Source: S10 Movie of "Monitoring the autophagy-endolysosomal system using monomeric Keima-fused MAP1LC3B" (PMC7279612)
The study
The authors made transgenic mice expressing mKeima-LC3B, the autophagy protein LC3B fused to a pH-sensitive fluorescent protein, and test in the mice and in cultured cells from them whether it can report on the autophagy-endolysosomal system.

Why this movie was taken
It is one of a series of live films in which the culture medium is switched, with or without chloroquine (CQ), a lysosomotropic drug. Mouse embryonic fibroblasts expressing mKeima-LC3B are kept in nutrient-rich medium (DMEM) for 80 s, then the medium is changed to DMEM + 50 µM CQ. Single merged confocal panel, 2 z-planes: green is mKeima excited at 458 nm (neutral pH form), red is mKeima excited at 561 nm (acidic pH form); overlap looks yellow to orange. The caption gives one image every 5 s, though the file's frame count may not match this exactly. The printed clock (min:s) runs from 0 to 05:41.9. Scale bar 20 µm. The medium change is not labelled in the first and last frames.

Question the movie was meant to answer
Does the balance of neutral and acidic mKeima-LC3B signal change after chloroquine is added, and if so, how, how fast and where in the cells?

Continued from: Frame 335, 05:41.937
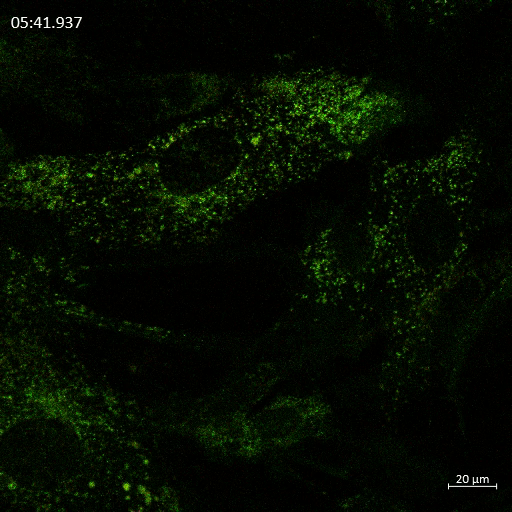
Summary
LC3B tags autophagosomes and enters endolysosomes with them when they fuse. V-ATPase acidifies those lumens, and protease-resistant mKeima reports their pH. For about the first 56 s, the elongated fibroblast's many puncta lean acidic (561/458 signal ratio about 1.4-1.5) and its neighbours look more mixed (about 1.05 or less), so much of the LC3B-positive population probably already sits in acidic compartments, while a haze marks neutral LC3B. The brief changes at 41 s fit a focal shift. At 56 s both signals dim together with their balance unchanged, which probably marks the medium change.

By 61 s the acid-form signal has fallen relative to the neutral form, and by 66 s many puncta lean neutral in place. The elongated cell's ends follow by 71-86 s; its large perinuclear compartment pauses at about equal signals at 76-87 s and joins them by 97-107 s. Chloroquine probably diffuses in uncharged and takes up protons faster than V-ATPase replaces them. The higher pH then holds until 342 s without visible recovery. New autophagosomes could not explain so fast a shift in puncta that keep their arrangement, and their number does not clearly rise. The large compartments do not measurably swell.

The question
Yes: the balance moves from acidic toward neutral mKeima-LC3B. Comparing 51, 66 and 107 s shows it best. Across the whole field the 561/458 ratio falls from about 0.85 to 0.35. The shift begins between 56 and 61 s, is half complete by about 61-66 s and about 90% complete by 87 s, and persists at 240 and 342 s. It occurs in puncta around the nucleus and at the ends of the elongated cell, and in its neighbours; a few large compartments lag but reach nearly the same endpoint.

The movie clearly shows the change, its speed and its place. It does not mark the switch, and the shift precedes the nominal 80 s, so the cause needs the companion films. When the same group changed the cells to fresh drug-free medium, both signals dipped and recovered with the ratio staying at 0.71-0.77. When chloroquine was given to starved cells in either medium, the ratio fell to about 0.3 right after a similar dip. Chloroquine is therefore the likely cause, and it probably acts within about 5-10 s of the exchange, though its arrival at the cells is not recorded directly.

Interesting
1. Large compartments neutralize later than small puncta. At 87 s the landmark still gives equal signals while the puncta around it are near 0.54. They may hold more buffer or take in base more slowly. The lag is fairly certain in the landmark and the largest lower-left compartments; the cause is a guess. Ratiometric pH calibration of individual compartments against their size, with and without bafilomycin, would test it.

2. Cells differ mainly in where they start. At 66 s the right-hand neighbour looks more neutral than the elongated cell, but it began at about 1.05 rather than 1.4; it and the elongated cell's perinuclear puncta have each completed about two thirds of their change, and the elongated cell's ends only about half. Lysosome maturity, LC3B left outside lysosomes or local drug arrival could differ. I am moderately sure of the difference, less sure of its source. Marking the perfusion front with an inert dye and calibrating each cell's baseline would help.

3. The accompanying medium changes the response. In the companion film where cells go from rich medium to starvation medium plus chloroquine, the acid-form signal first rises and the ratio then falls over minutes instead of seconds. Sudden starvation may raise proton pumping and oppose the base, or the new medium may slow drug entry. Confidence is moderate, because each condition is one film. Repeats with matched medium pH, with and without bafilomycin, would decide.

